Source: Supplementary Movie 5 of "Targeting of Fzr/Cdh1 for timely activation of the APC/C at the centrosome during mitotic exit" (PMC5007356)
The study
The authors examine the APC/C activator Fzr (Cdh1) and the centrosome protein Spd2 in fly cells and tissues, and ask whether where an activator sits in the cell matters for APC/C activity.

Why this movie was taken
It follows Cyclin B, a known APC/C substrate, in a live neuroblast (neural stem cell) from a third-instar larval brain, dissected and slightly squashed. The animal is spd2-null but carries a transgene for wild-type Spd2 tagged with RFP; it is the comparison for neuroblasts carrying a mutant Spd2. Green is CycB-GFP; red is RFP-Spd2, a centrosome component. Single panel, spinning disk confocal, single optical sections, 100x lens. The printed clock (min:s) runs from -06:15 to 10:30, about 15 s per frame; time zero is probably anaphase onset, but this is not stated for this movie. Scale bar 5 µm.

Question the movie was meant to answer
How do the amount and distribution of CycB-GFP in different parts of the neuroblast change over time around mitotic exit?

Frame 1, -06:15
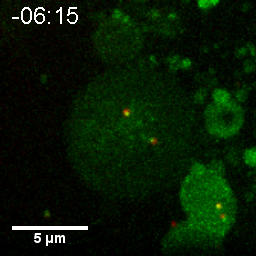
The system is a Drosophila neuroblast, a stem cell that divides asymmetrically into a large self-renewing neuroblast and a small ganglion mother cell. Cyclin B activates Cdk1 to drive and hold mitosis. Once the spindle checkpoint is satisfied, the APC/C ubiquitinates Cyclin B for proteasomal destruction, first with Fzy (Cdc20) and later with Fzr (Cdh1), permitting mitotic exit. In fly embryos, Cyclin B loss is known to begin at centrosomes and spread along the spindle, so location may matter. Spd2 helps recruit pericentriolar material; here wild-type RFP-Spd2 replaces the missing protein, and CycB-GFP reports where Cyclin B persists.

The large neuroblast still holds Cyclin B, dim and diffuse through its cytoplasm. Two Spd2-marked centrosomes lie about 2.5 µm apart, each overlapping a CycB-GFP focus on the side facing its partner, with slightly more Cyclin B between them. No clear nuclear void remains, so the cell is probably in early mitosis with a spindle forming, although chromosomes and microtubules are unlabelled. The smaller neighbours give context: one keeps Cyclin B in a cytoplasmic ring around a dark centre, probably an interphase nucleus, while another is much richer in Cyclin B and has two close centrosomes.

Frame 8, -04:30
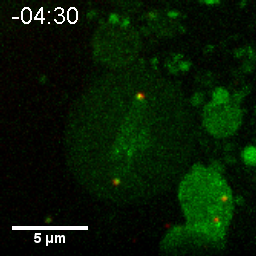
The neuroblast is building its bipolar spindle, and Cyclin B is concentrating on it rather than disappearing. The Spd2-marked centrosomes move apart steadily, from about 2.6 to 5.9 µm, slowing only slightly, while their axis swings by roughly 60°. Both stay in the optical section, so this is mostly true separation. Kinesin-5 sliding antiparallel microtubules apart and dynein pulling on astral microtubules probably drive it, with dynein or drag perhaps turning the axis.

Cyclin B goes from a vague central haze to an elongated, spindle-shaped enrichment between the poles, while persisting at both centrosomes. This supports the earlier reading of early mitosis: probably prometaphase, with Cyclin B–Cdk1 loading onto spindle microtubules and the checkpoint still restraining APC/C-Fzy. No local loss is evident yet.

The Cyclin B-rich neighbour's centrosomes also separate overall, less regularly. The ring-like neighbour loses its dark centre, through either Cyclin B entering the nucleus or a focal shift.

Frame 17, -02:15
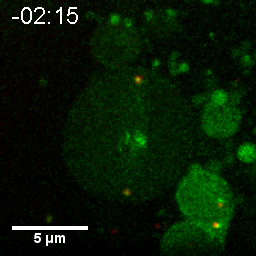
The neuroblast's spindle is approaching full length while Cyclin B gathers at mid-spindle, where the chromosomes should be aligning. The Spd2-marked centrosomes separate from about 5.9 to 7.5 µm, mostly in the first minute before slowing sharply, and the axis turns only about 10° more. Outward sliding and pulling are probably nearing balance with inward forces as chromosomes become bioriented, consistent with late prometaphase to metaphase.

Cyclin B's broad spindle enrichment gives way by about -03:45 to bright clumps midway between the poles, which persist as a short, irregular band across the axis. These are probably kinetochores or centromeric chromatin: in human cells, Cyclin B1 binds Mad1 at kinetochores. Without a chromosome marker, kinetochore-fibre ends remain possible.

Both centrosomes retain some Cyclin B, though the signal there looks weaker at the end, within what focus could explain. The cytoplasmic pool is still present, so this looks like relocalization, with no clear sign of bulk APC/C-driven destruction. The Cyclin B-rich neighbour's centrosomes fluctuate without net separation.

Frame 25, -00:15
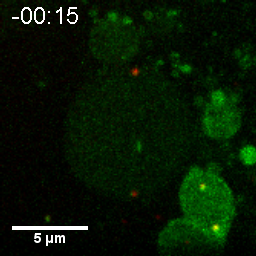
The neuroblast has probably satisfied the spindle checkpoint, and APC/C-Fzy is now depleting Cyclin B, most visibly from the spindle. The mid-spindle clumps stay bright until about -01:30, fade and compact by -01:00, and shrink to a faint remnant by -00:30. Both centrosomes keep strong Cyclin B next to Spd2 until about -01:30 to -01:15, so the earlier weakening there was probably focal. They then fade over the same minute as the clumps, ending with Spd2 still present but little Cyclin B, so this cell gives no clear sign of the centrosome-first order described in fly embryos. The diffuse cytoplasmic pool has also begun to fall from about -01:00, but only by some 15–20%.

Spindle-bound Cyclin B therefore falls before most of the cytoplasmic pool, which fits local destruction, although release into the cytoplasm or checkpoint-protein stripping from kinetochores could contribute. Bleaching is unlikely, because the Cyclin B-rich neighbour keeps both its cytoplasmic and centrosomal signal.

The poles hold near 7.5 µm until about -01:00, then reach 8.0 µm, perhaps the first elongation toward anaphase. The neighbour's centrosomes separate from about 1.4 to 2.8 µm, suggesting an earlier mitotic stage.

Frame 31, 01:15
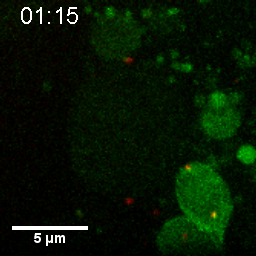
The neuroblast is probably in anaphase, its spindle elongating as the APC/C clears the remaining Cyclin B. The mid-spindle remnant has vanished by 00:00 and does not return. The Spd2-marked poles then separate steadily, from about 8.0 to 9.3 µm (roughly 0.9 µm/min). This fits anaphase B: falling Cdk1 activity probably lets midzone microtubules slide apart, perhaps aided by astral pulling. Time zero therefore fits anaphase onset, though chromatids are unlabelled.

The diffuse cytoplasmic Cyclin B, which outlasted the spindle pool, now fades gradually, but a little over half of its metaphase level remains at 01:15. Bleaching cannot account for the loss, since the Cyclin B-rich neighbour stays bright. Both activators may drive it: in fly S2 cells, depleting Fzr slows Cyclin B loss during anaphase [PMC6706241]. The movie cannot separate them. Spd2 stays at both poles without detectable Cyclin B, so the centrosomes persist after losing this pool. No furrow is visible yet.

The neighbour keeps centrosomal Cyclin B while its centrosomes move from 2.8 to about 3.5 µm apart, mostly by 00:15.

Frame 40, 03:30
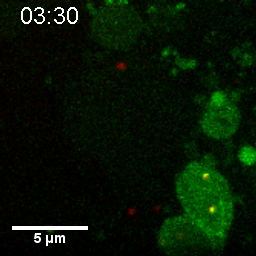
The neuroblast is dividing asymmetrically, which places it in late anaphase to telophase. From about 01:45 its visible flank draws in nearer one pole, by some 2 µm at that level by 03:30, so the cell tapers from a sphere to a broad body with a narrow protrusion. The opposite flank lies against the bright neighbour and cannot be judged. An actomyosin ring, unlabelled here, presumably drives this furrow, set to yield a large neuroblast and a small ganglion mother cell.

The Spd2-marked poles separate from about 9.3 to 10 µm by 02:15–02:45, slowing as they go, then draw back to about 9.6 µm. Midzone sliding has probably stopped; the retreat could reflect spindle remodelling or tilt out of the optical section.

Cytoplasmic Cyclin B keeps falling, from a little over half to a little over a third of its metaphase level, and neither centrosome regains any. This fits continued APC/C activity, probably increasingly through Fzr, although low synthesis could contribute.

The Cyclin B-rich neighbour keeps both pools. Its centrosomes stay about 3.6 µm apart until 02:15, then come to about 2.3 µm by 03:30, so their separation is not a steady progression; tilt could contribute. The ring-like neighbour's dark centre reappears, so its earlier loss was probably focal.

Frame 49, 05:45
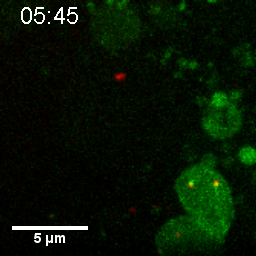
The neuroblast is completing its asymmetric division and probably moving from telophase into early interphase. By about 04:15–05:00 a rounded cell some 8.5 µm across has a small daughter about 3.3 µm wide set off by a sharp shoulder, presumably the ganglion mother cell. Cyclin B keeps declining in the large cell, from a little over a third to about a fifth of its metaphase level, and is at least as low in the small one. Continued destruction, as expected of APC/C-Fzr, would explain this.

The Spd2-marked centrosomes draw from about 9.6 to 8.8 µm apart, mainly because the brighter one, in the large cell, moves inward by about 0.7 µm. The cell's border with the overlying cell stays put, so the centrosome is leaving the cortex rather than riding on it; spindle disassembly may free it to follow the re-forming nucleus. This makes simple tilt less likely than I suggested earlier.

That centrosome also broadens, perhaps as its centriole pair begins to separate, while the small daughter's dims progressively. The small cell may be shedding pericentriolar material that the neuroblast keeps, although focus could contribute.

The Cyclin B-rich neighbour keeps both Cyclin B pools. Its centrosome axis swings about 80°, fastest between 03:45 and 04:15, and separation falls from 2.3 to about 1.7 µm. Dynein pulling on astral microtubules could be turning the pair, with some shortening from tilt.

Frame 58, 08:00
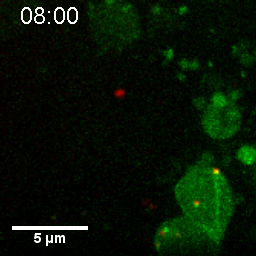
The neuroblast is probably now in early interphase, its Cyclin B down to roughly 15% of the metaphase level and barely detectable eight minutes after inferred anaphase onset, which fits sustained APC/C-Fzr activity. Its bright Spd2-marked centrosome travels another 1.1 µm inward at a steady 0.5 µm/min, without regaining Cyclin B, while the cell's border on that side stays where it was. It rounds up from its broadened shape, which weakens my suggestion of separating centrioles.

The small daughter's dim centrosome moves about 1 µm sideways, toward a second dim Spd2 focus that already lay outside the neuroblast before division; they come from about 1.6 to 0.5 µm apart. That second focus is therefore not the neuroblast's, and probably belongs to a neighbouring cell.

The Cyclin B-rich neighbour's centrosomes separate again, from 1.7 to about 2.5 µm, while their axis turns about 60°, with almost half of that between 06:15 and 06:30. From 06:30 a straight, Cyclin B-rich line runs from one centrosome down the cell. It could be a microtubule bundle carrying Cyclin B, although a cell or nuclear boundary is possible. In the adjoining cell, Cyclin B appears beside Spd2 from 07:15, through recruitment or a focal change. Centrosomal Cyclin B in these cells argues against bleaching explaining its absence from the neuroblast.

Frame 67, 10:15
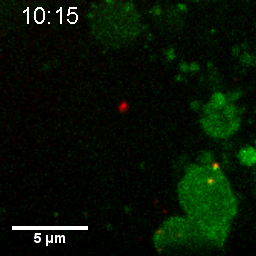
The neuroblast is probably still in early interphase, with Cyclin B at only about a tenth of its metaphase level ten minutes after inferred anaphase onset, as expected from sustained APC/C-Fzr activity plus little new synthesis. Its bright, Spd2-rich centrosome moves another 0.9 µm inward at about 0.4 µm/min and regains no Cyclin B. Nearby cells and the neuroblast's own border barely shift, so this is neither drift nor a retreating cortex: the centrosome now lies over 3 µm inside the cell. The re-forming nucleus or pulling on its microtubules may be carrying it.

The small daughter's dim centrosome shifts less than 1 µm, while the separate focus beside it appears to jump up to about 2 µm away around 09:00–09:30 and return, ending about 0.9 µm off, so their convergence was not lasting.

The Cyclin B-rich neighbour keeps both Cyclin B pools as its inner centrosome moves toward its partner, cutting separation from 2.5 to about 1.1 µm by 09:15, where it holds. Such repeated reversals suggest G2 or prophase, making my earlier mitotic reading less secure. The Cyclin B line fades, and the adjoining cell's Cyclin B signal beside Spd2 weakens, so focal changes may explain both.

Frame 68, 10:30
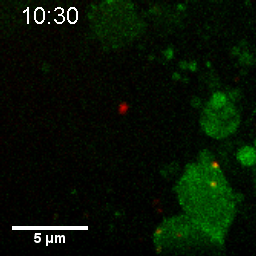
The neuroblast shows no meaningful change in these last 15 seconds, and its Cyclin B stays at a tenth or less of the metaphase level, close to background, ten and a half minutes after inferred anaphase onset. The bright Spd2-marked centrosome still lacks Cyclin B and shifts only about 0.1 µm, no more than its earlier inward drift would predict. The low-Cyclin B state therefore holds to the end, as expected if APC/C-Fzr keeps Cdk1 activity low in early interphase, although low synthesis could also contribute.

The two dim Spd2 foci move from about 0.9 to 0.6 µm apart, and the Cyclin B-rich neighbour's centrosomes from about 1.1 to 1.3 µm; both are too small to read as directed movement. The neighbour keeps its cytoplasmic and centrosomal Cyclin B, so the loss is specific to the cell that left mitosis. Across the movie, that cell lost Cyclin B from spindle and centrosomes first, then over several minutes from the cytoplasm as it divided unequally. Spd2 remained at both centrosomes, though ever more weakly in the small daughter.

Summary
Cyclin B activates Cdk1 to hold the neuroblast in mitosis until APC/C-driven destruction lets it exit. From -06:15 to -02:15, the cell builds its spindle: Spd2-marked centrosomes separate from about 2.5 to 7.5 µm while Cyclin B stays at both and collects on the spindle, then, by about -03:45, in mid-spindle clumps, probably at kinetochores. Between -01:30 and -00:15, Cyclin B fades from clumps and centrosomes together, while the cytoplasmic pool falls by only 15–20%. The last remnant vanishes by 00:00, the probable anaphase onset. The poles then separate to about 10 µm by 02:15–02:45. From about 01:45 the cell furrows near one pole, and by 04:15–05:00 a large neuroblast (about 8.5 µm) and a small daughter (about 3.3 µm) are distinguishable.

Cytoplasmic Cyclin B declines throughout, halving about every three minutes: a little over half remains at 01:15, over a third at 03:30, a fifth at 05:45 and a tenth or less by 10:30. APC/C-Fzy followed by APC/C-Fzr probably drives this, although low synthesis could contribute. Spd2 outlasts Cyclin B at both centrosomes, but dims in the small daughter. A Cyclin B-rich neighbour keeps its signal, so bleaching cannot explain the loss.

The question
The neuroblast loses Cyclin B in two steps: rapidly from mid-spindle and both centrosomes (-01:30 to 00:00), then gradually from the cytoplasm (starting about -01:00 and continuing past 05:45), without recovery by 10:30. The -02:15 frame shows the localized pools, and those at 03:30, 08:00 and 10:30 show Spd2 without Cyclin B; the -01:30 to 01:15 interval shows the order.

The movie answers the descriptive question clearly for spindle and centrosomes, and adequately for the dim cytoplasm. It cannot distinguish destruction from release at the spindle, or Fzy from Fzr. One cell with wild-type Spd2 cannot show that Spd2 directs the loss. The companion neuroblast with mutant Spd2-DK, which lacks the motifs that Fzr recognises [PMC10074082], shows the same order: localized Cyclin B gone by 00:00, cytoplasm fading afterwards. Fzr recognition of Spd2 is therefore probably not needed for this pattern.

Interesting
The mid-spindle clumps persist until just before inferred anaphase, then vanish within about 90 seconds. Cyclin B may mark kinetochores until the checkpoint is satisfied. I am fairly sure of the timing, less of the site. Imaging with a kinetochore marker and Mad1, with and without proteasome inhibition, would separate stripping from destruction.

After mitosis, the neuroblast's centrosome stays Spd2-rich while the small daughter's dims, and the former travels from under 1 to over 3 µm inside a border that does not move. Cortical relaxation therefore cannot carry it; nuclear re-formation or microtubule forces might. The dimming may involve APC/C-Fzr itself, which lowers Spd2 levels in fly brains [PMC10074082]. Another neuroblast with wild-type Spd2 shows the same contrast, so focus is unlikely to be the whole cause. Z-stacks with centriole-age, nuclear and membrane markers would test this.

The neighbour's Cyclin B-positive centrosomes repeatedly separate and approach, with large axis turns. Dynein and kinesin-5 may be competing in G2 or prophase. Confidence is moderate because of tilt; three-dimensional tracking with a nuclear-envelope marker and motor inhibition would help.

